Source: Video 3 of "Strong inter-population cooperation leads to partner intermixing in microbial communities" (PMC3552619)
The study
The authors use simulations and engineered budding yeast (Saccharomyces cerevisiae) communities to ask how the ecological interaction between two populations, such as competition, one-way benefit or two-way benefit, affects how they are arranged in space.

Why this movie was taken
It is one of the competition cases. Two non-mating prototrophic strains share nutrients and space on agarose minimal medium at 30°C. They come from different genetic backgrounds and differ in fitness by about 20%. Green: strain G (RM11 background, expressing GFP). Red: strain R (S288C background, expressing DsRed). Cells were spread evenly at 500 cells/mm2 in total, R:G = 1:1. Single panel, seen from the top, fluorescence microscopy with a 10× objective. Each channel was normalized to the same maximum at all times, so brightness does not compare directly between frames. The printed clock runs from 7 to 44 hours, apparently one frame per hour. Scale bar 100 µm.

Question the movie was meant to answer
How does the arrangement of the two populations, seen from above, change as the community grows?

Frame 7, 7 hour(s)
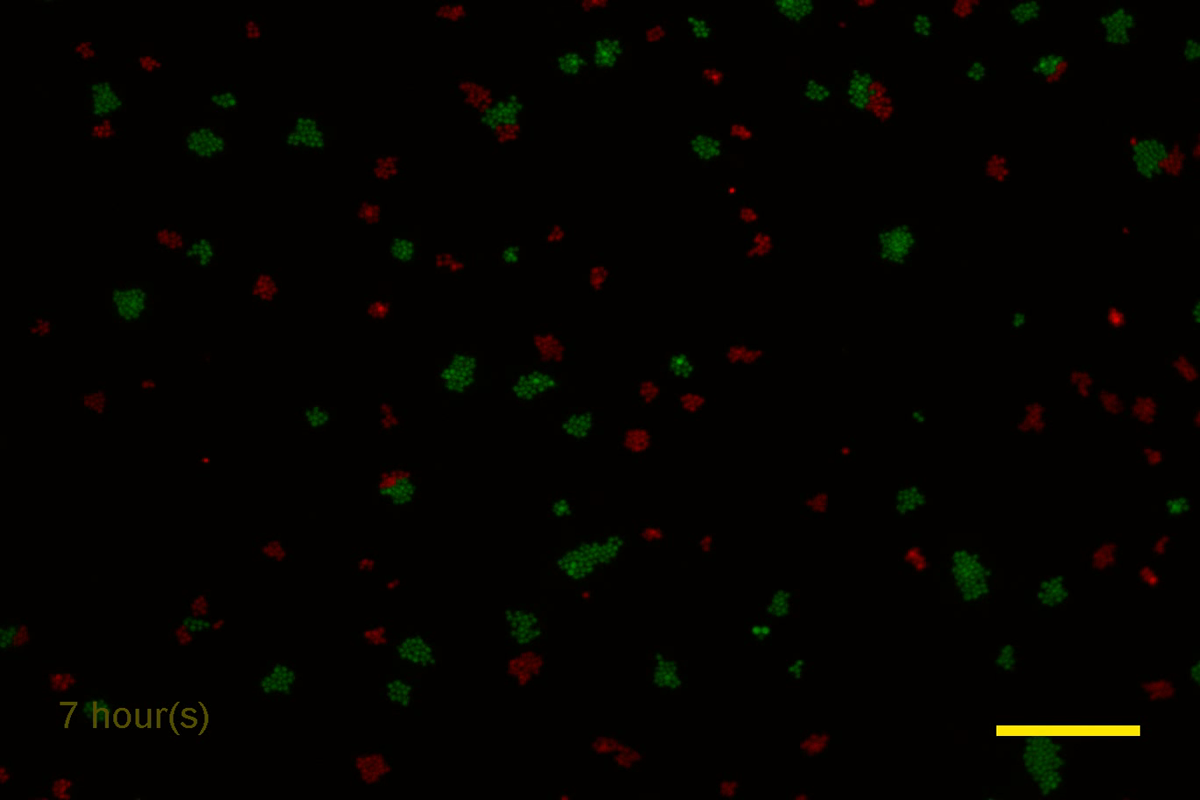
Two budding yeast strains are growing on a shared agarose surface. They are prototrophs, so neither needs the other, and they do not mate; they interact mainly by drawing on the same diffusing nutrients and occupying the same space. Yeast cannot swim or crawl, so each bud stays beside its mother and a founder becomes a clonal patch. The experiment asks whether competition, with about a 20% fitness difference, keeps these patches segregated, mixes them, or lets one strain cover the other.

At 7 hours the community is still a set of separate microcolonies, mostly one strain each and flat enough to resolve individual cells. Wide bare gaps suggest that space is not yet limiting for most of them, and nutrients probably are not either. R began with more founders in this field, roughly 80 spots against 55, and covered slightly more ground at first, but G overtook it by about 5 hours. Since the first hour a typical G colony has expanded its footprint about fivefold and a typical R colony about threefold, so G is already dividing faster. Many G colonies hold a few dozen cells, about three doublings, because several founders were already small clusters in the first hour. Both strains also have stragglers of one or a few cells, probably late starters or slow dividers. Where G and R founders landed close together, their colonies already abut along distinct borders, the first places where they compete for room.

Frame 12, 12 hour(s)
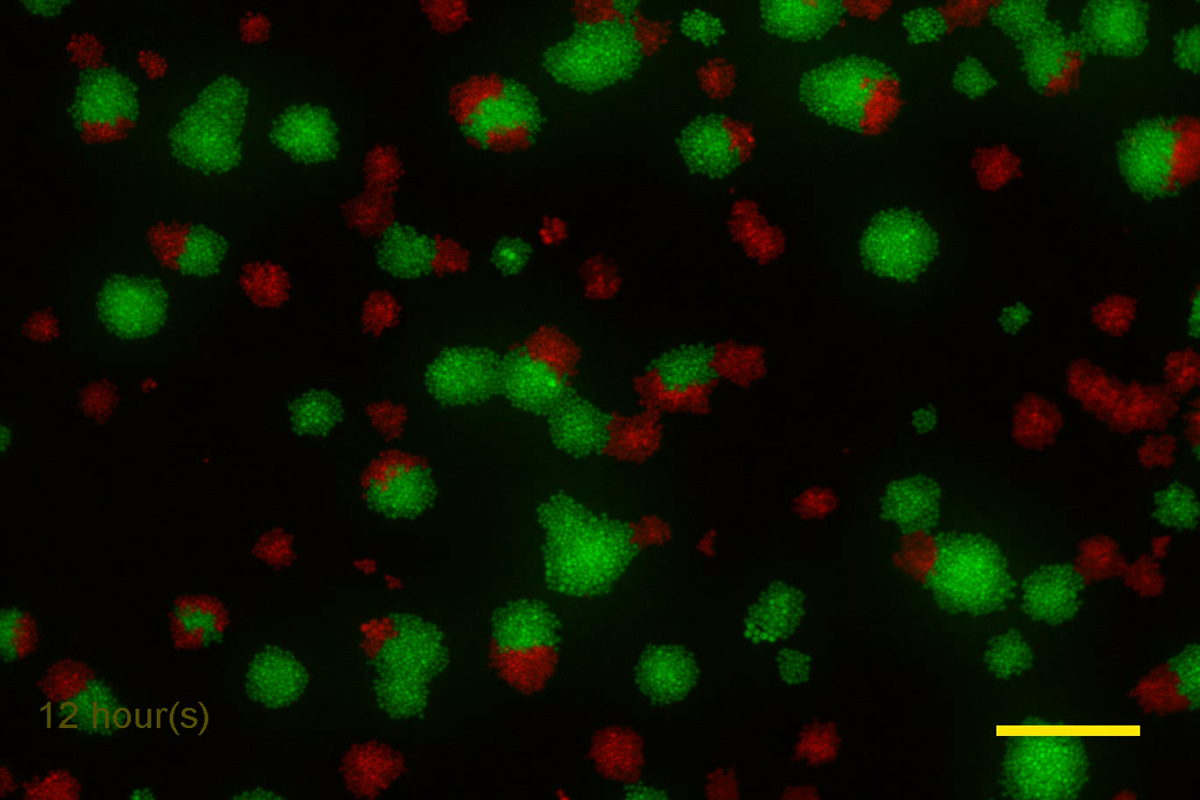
Both strains keep dividing, and growth is now closing the gaps. Isolated G colonies have spread their footprint about 4.4-fold since 7 hours and isolated R colonies about 3.6-fold, so both have roughly doubled in width but G expands some 15–20% faster per hour. That is close to the stated fitness gap, so G's larger patches reflect faster growth as well as a head start. Brighter centres in the G colonies suggest that cells pushed by dividing neighbours are also stacking upward, so footprint probably undercounts division.

Neighbouring colonies fuse as they expand, G with G into continuous patches and R with R into chains. Where G meets R, each strain stays on its own side of a slightly ragged border, as expected for immotile cells whose daughters remain local. Some small G patches are now flanked by R, so local position can still outweigh fitness. A few R stragglers have scarcely divided, perhaps damaged or respiration-deficient cells. One lone R cell stayed undivided until its DsRed signal all but disappeared between 11 and 12 hours, just as a spreading G colony reached it; it was probably covered.

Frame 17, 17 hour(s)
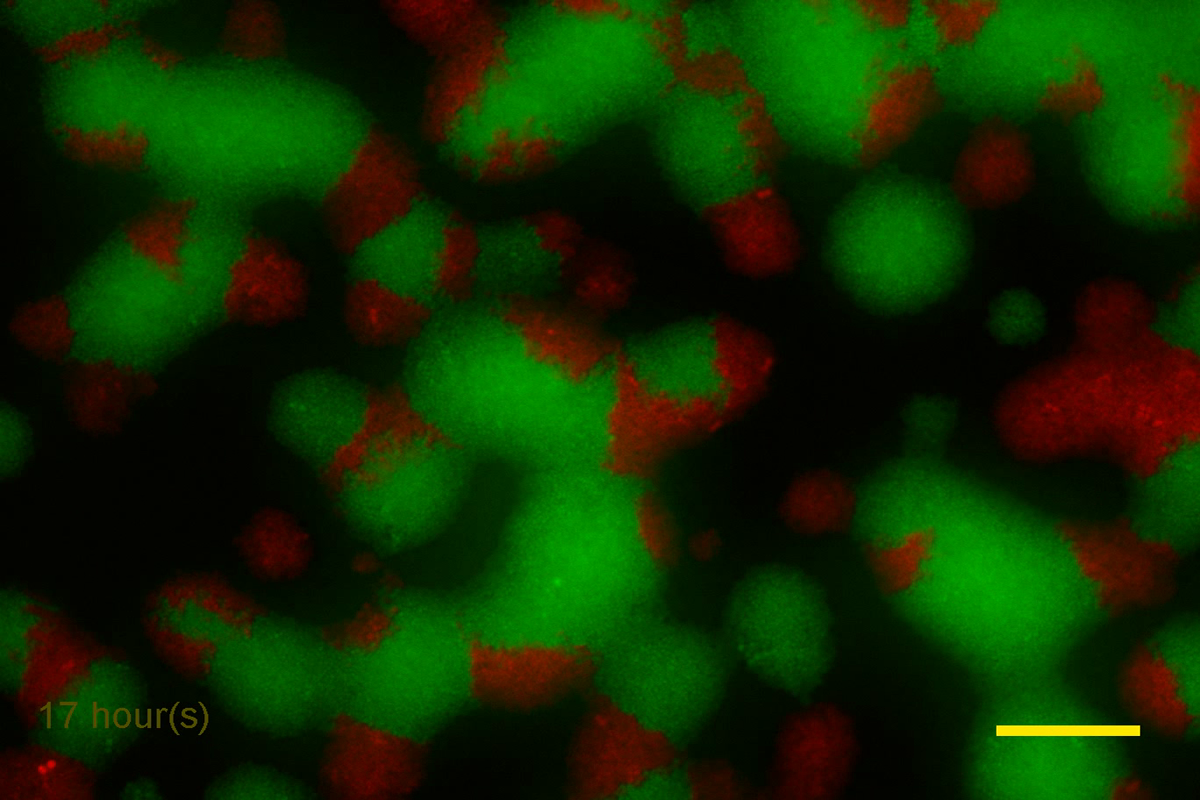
The community is shifting from spreading sideways to piling upward. Isolated G colonies have widened about 1.8-fold, roughly tripling their footprint, while cells blur into smooth, hazy mounds. That is slower spread than in the previous five hours, so if the cells still divide about as fast as before, the footprint cannot hold all the new ones and many are probably stacking in layers.

G keeps its advantage: comparable isolated R colonies have widened about 1.6-fold, although haze from thick G mounds may exaggerate the gap. Neighbouring G colonies fuse into long ridges, leaving many R patches as wedges and pockets, one now nearly enclosed. R nevertheless holds its ground in a large merged patch and between G colonies.

Most borders stay in place but become more jagged, probably because dividing cells push against each other unevenly. At one contact, G and R look speckled together, suggesting local intermixing or one strain overlying the other. Some R stragglers still barely grow. Bare gaps remain over about a third of the surface, so crowding is still local.

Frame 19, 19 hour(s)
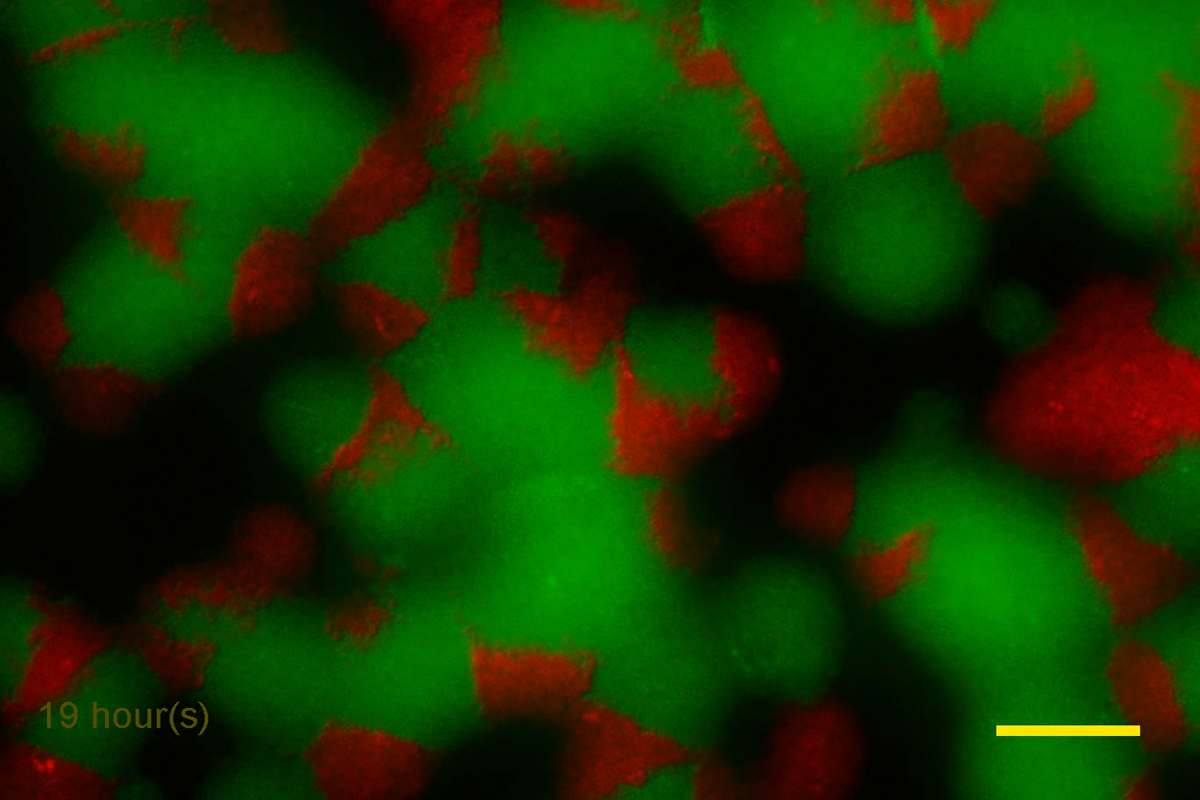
Colonies are turning from neighbours into a packed mosaic, with G taking about three-fifths of the newly filled space. The large isolated G colony widens about 1.2-fold until it abuts its G and R neighbours. Less crowded R colonies widen about 1.1- to 1.2-fold, so over these two hours the strains' sideways spread is too similar to show the fitness gap; G gains more ground mainly because it already has more edge facing bare agarose.

Expanding G mounds squeeze some trapped R patches: one R strip between two G colonies thins along part of its length, and other contacts become narrow seams. Squeezed or partly overlain cells would look alike from above. Several borders also sharpen or straighten, so the earlier jaggedness is not a general trend; straight seams probably form where two mounds press against each other.

R persists by linking up. Two R patches join into a band separating G masses, a lone R colony meets its R neighbours, and an R straggler is reached by an adjacent R sliver. Cell texture keeps fading within G, consistent with continued stacking.

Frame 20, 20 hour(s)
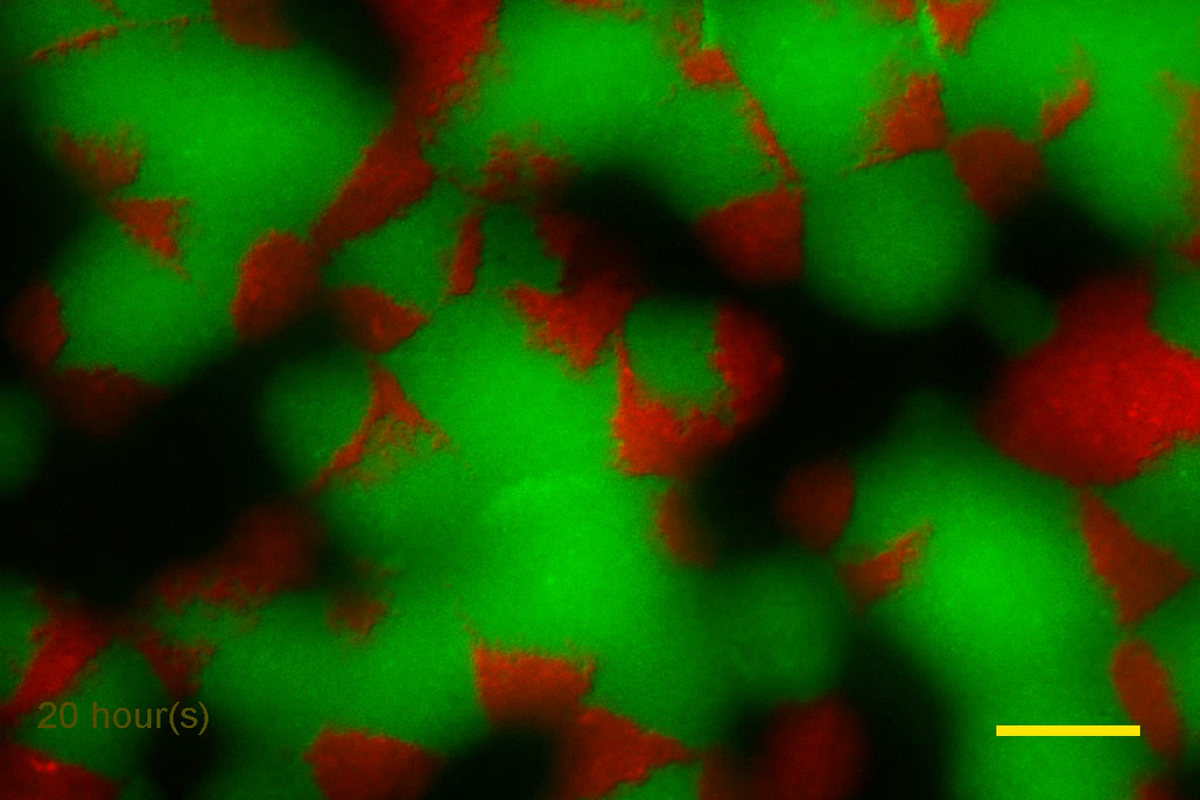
The mosaic's layout is now largely set, and the spread into bare ground is slowing: the strains claim about 4% of the surface in this hour, against about 6% in the hour before. Most G–R borders keep their position and even their individual teeth, including the R patch wrapped around a small G colony. This fits packed, immotile cells: a cell inside a patch can move only if its neighbours are displaced, so much of the new growth probably goes upward, although slowing division would look similar from above.

G mounds creep into bare gaps, and the small lone G colony now blends into its larger G neighbour. Borders are not frozen, however: a few R wedges and seams between G masses look slightly narrower, through squeezing or overlying G cells, while larger R patches hold or slightly gain area. GFP looks stronger across G, but because display scaling can shift between frames, this is not evidence of a sudden G surge.

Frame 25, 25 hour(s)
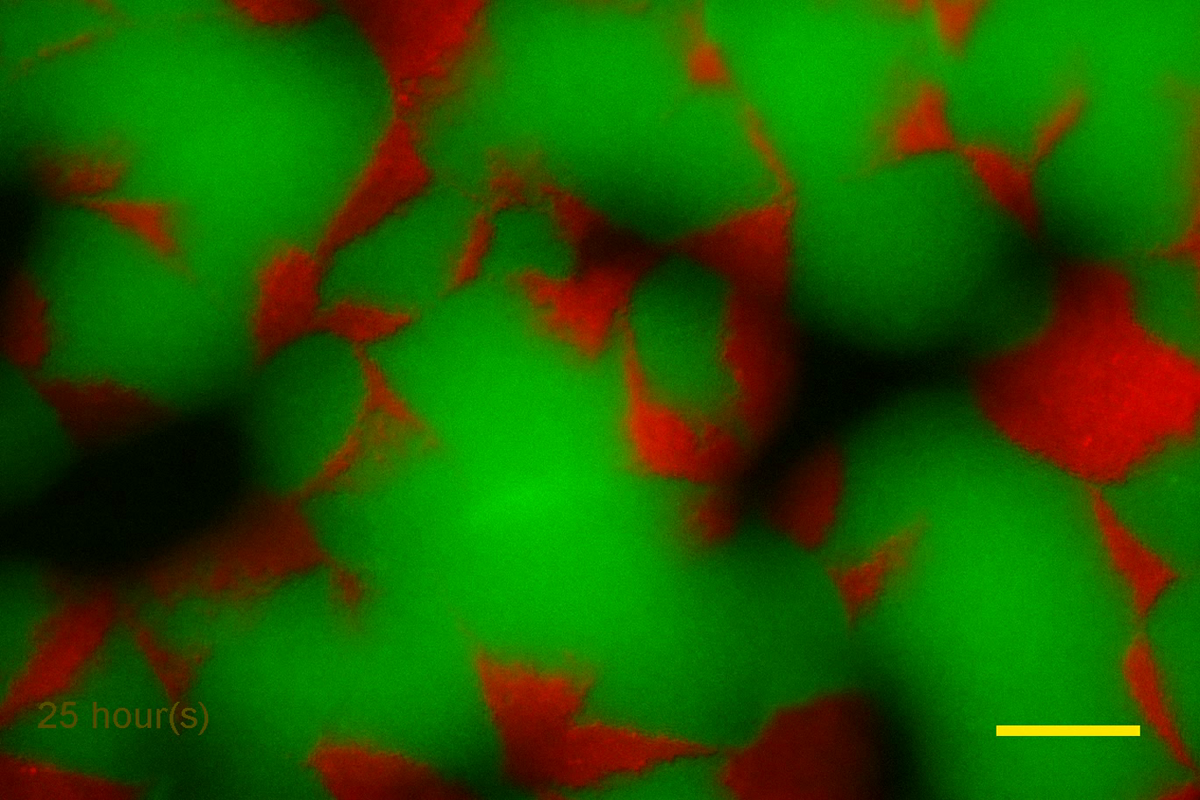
G keeps gaining ground, steadily rather than in a burst, by filling gaps and pressing on R from several sides; it rises from a little over half to about two-thirds of the surface. Its mounds now bulge outward and leave R patches with concave sides: a rounded R colony between G mounds becomes a wedge, and R patches at the far side of a broad G mass thin to slivers, from about 40 to 20–25 µm wide. R patches on opposite flanks of the largest, central G mass shift about 5 µm away from it in opposite directions, as expected if its dividing cells push outward, although taller G mounds overhanging R would also narrow R from above.

R still grows where it has room. The R wedge beside the central gap extends until it meets neighbouring R patches, and a lower R colony widens and joins the R patch next to it. The largest R patch holds or slightly gains area, as its interior is farther from G. Gains at open edges nearly balance losses to G, so R keeps roughly a fifth of the surface.

Most patches keep their neighbours, but the borders between them still shift. Fine teeth also blur, probably as the community thickens. Bare agarose persists, so some lateral growth remains possible.

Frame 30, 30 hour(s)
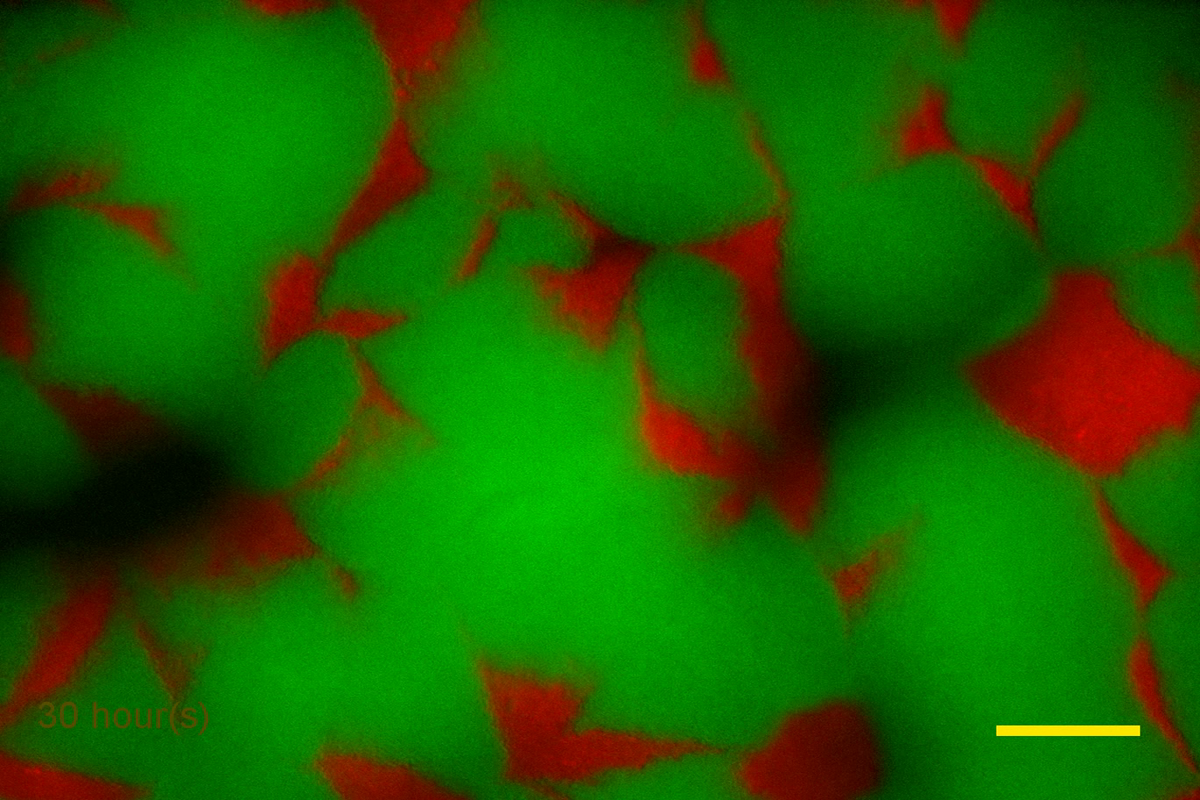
The community is spending its remaining lateral growth on the last bare agarose, so the largest movement is now at the gaps. The G mounds above and below the central gap close in, the cleft between two G mounds beside the largest R patch seals, and the gap on the far side of the community narrows. The change is gradual, with no sudden collapse of R.

R claims part of this space too. Its flank along the small enclosed G colony advances into the central gap and appears to meet the R patch opposite, linking two patches. That G colony and the R beside it shift about 8–10 µm the same way, while a triangular R patch on the other side of the broad G mass moves about 5 µm the opposite way. Dividing cells in that mass are probably pushing both outward, toward the sides that yield.

Away from gaps, R wedges and slivers keep their neighbours but narrow by roughly a tenth to a fifth, and with little open ground left to gain, R's visible share starts to slip, from about 21% to 19% of the surface. The largest R patch keeps its area but is moulded into a pointed diamond by surrounding G mounds. The slow border change could reflect confinement or dwindling nutrients, and upward growth cannot be measured from above.

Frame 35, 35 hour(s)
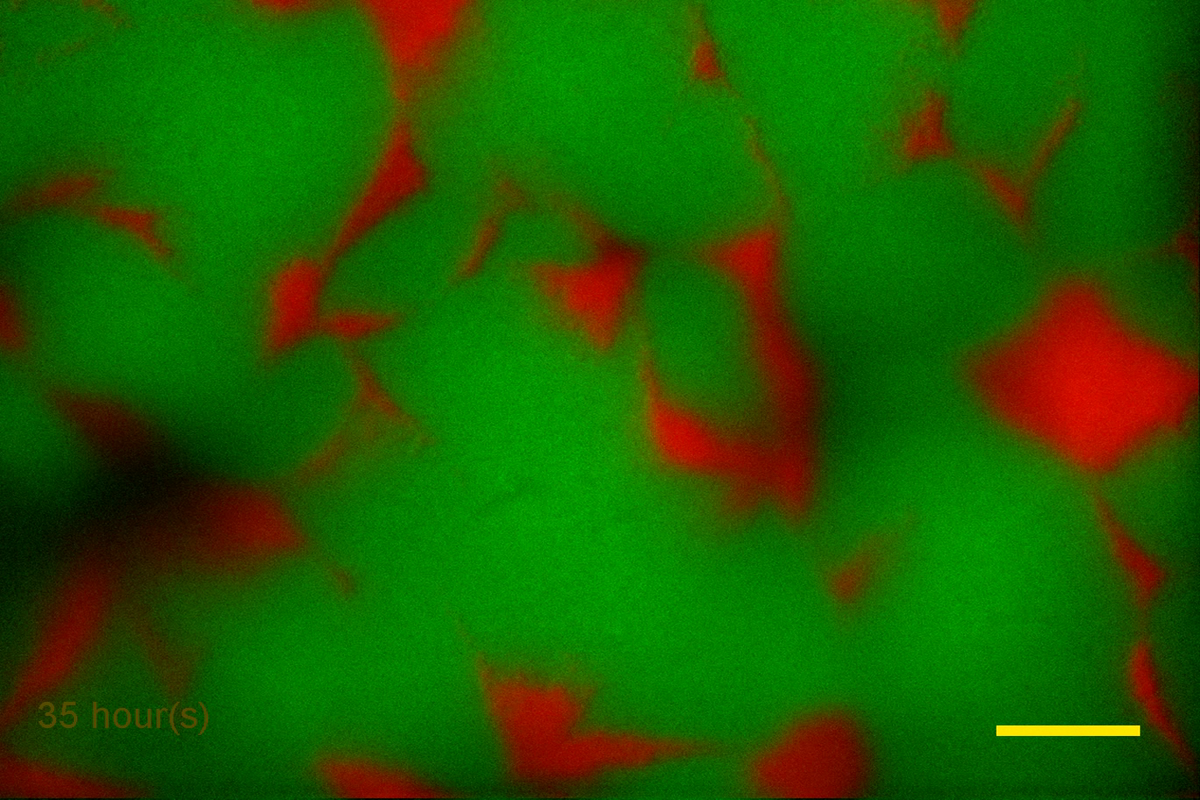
The community is closing its last bare ground. G mounds above and below the central gap spread until a dim G signal spans it, mostly by 33 hours, leaving G between the R flank and the diamond-shaped R patch. The gap beside the lower R colony also fills with G, while the far-side cleft narrows between R patches but remains dark. GFP becomes more even between mound centres and valleys, suggesting that the valleys are thickening, although scattered light from tall mounds could contribute.

Away from the gaps, patches keep their neighbours, but G still advances on R. R's visible share falls from about 19% to 16–17% of the surface by 34 hours: wedges narrow slightly, the diamond loses about 5%, and the small enclosed G colony widens by roughly 8 µm into the R limb beside it, whose outer side no longer has a gap to move into. G may be squeezing R or growing over its edges. Around that colony, R now forms a more continuous U, supporting the earlier inference that its patches had linked.

The abrupt softening and apparent thinning of R slivers at 35 hours is probably largely a focus change, not sudden R loss.

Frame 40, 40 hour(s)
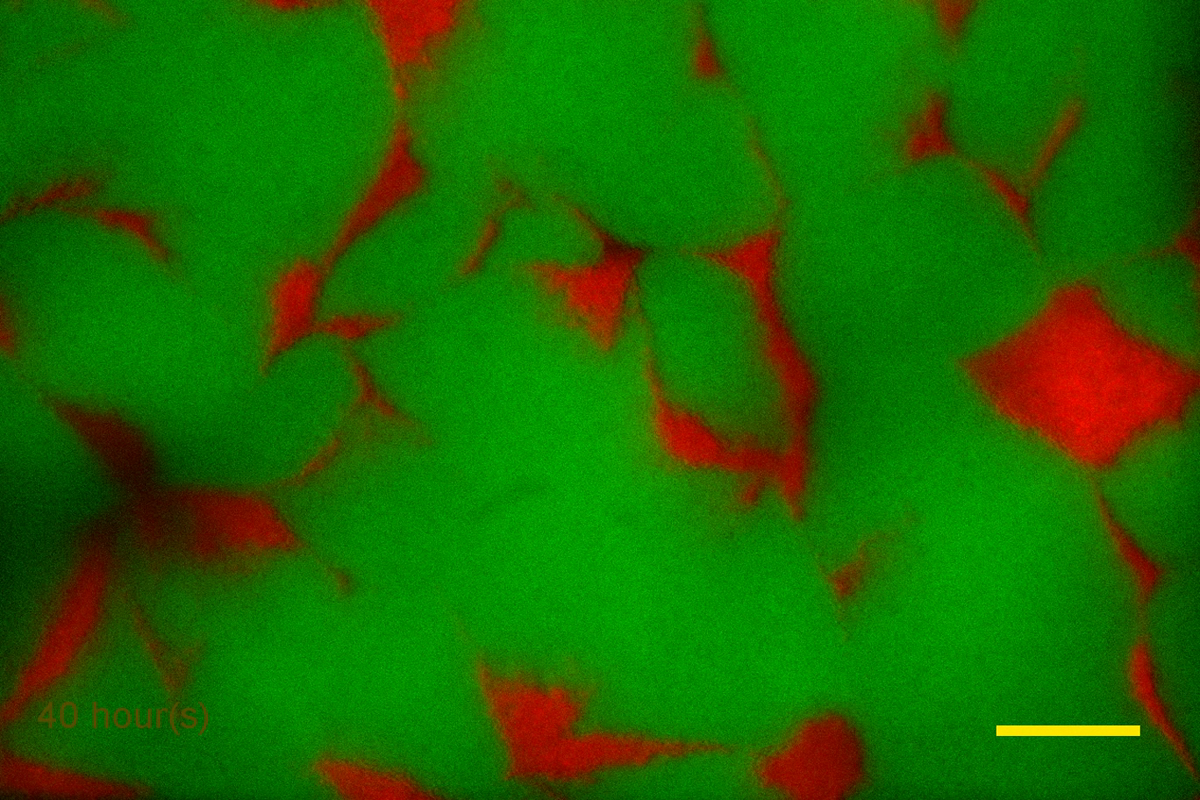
The community is filling its last visible cleft while its patches stay in place and R slowly narrows. R patches lining the far-side cleft extend into it gradually, and by 40 hours a dim R signal joins three of them at a junction, with dim G spreading along the outer side. R probably wins much of this space because its cells already bordered it, whereas G mounds flanked and took most of the central gap. The faint signal suggests a thin or low-lying layer, though scattered light from the flanks could contribute. The central valley also evens out in GFP, consistent with thickening.

Elsewhere the R diamond, the U around the small G colony and the narrow R seams keep their neighbours and shift by about 1 µm or less, yet most shrink. R's visible share drops from about 15% at 36 hours, when the slivers were sharp again, to 13%, and the limb of the U beside the small G colony thins from about 27 to 22 µm. Shrinking from the edges without moving fits G leaning over R borders, though local squeezing remains possible. Packing and probably nutrient depletion now slow both strains, so R persists in confined patches that are still losing ground.

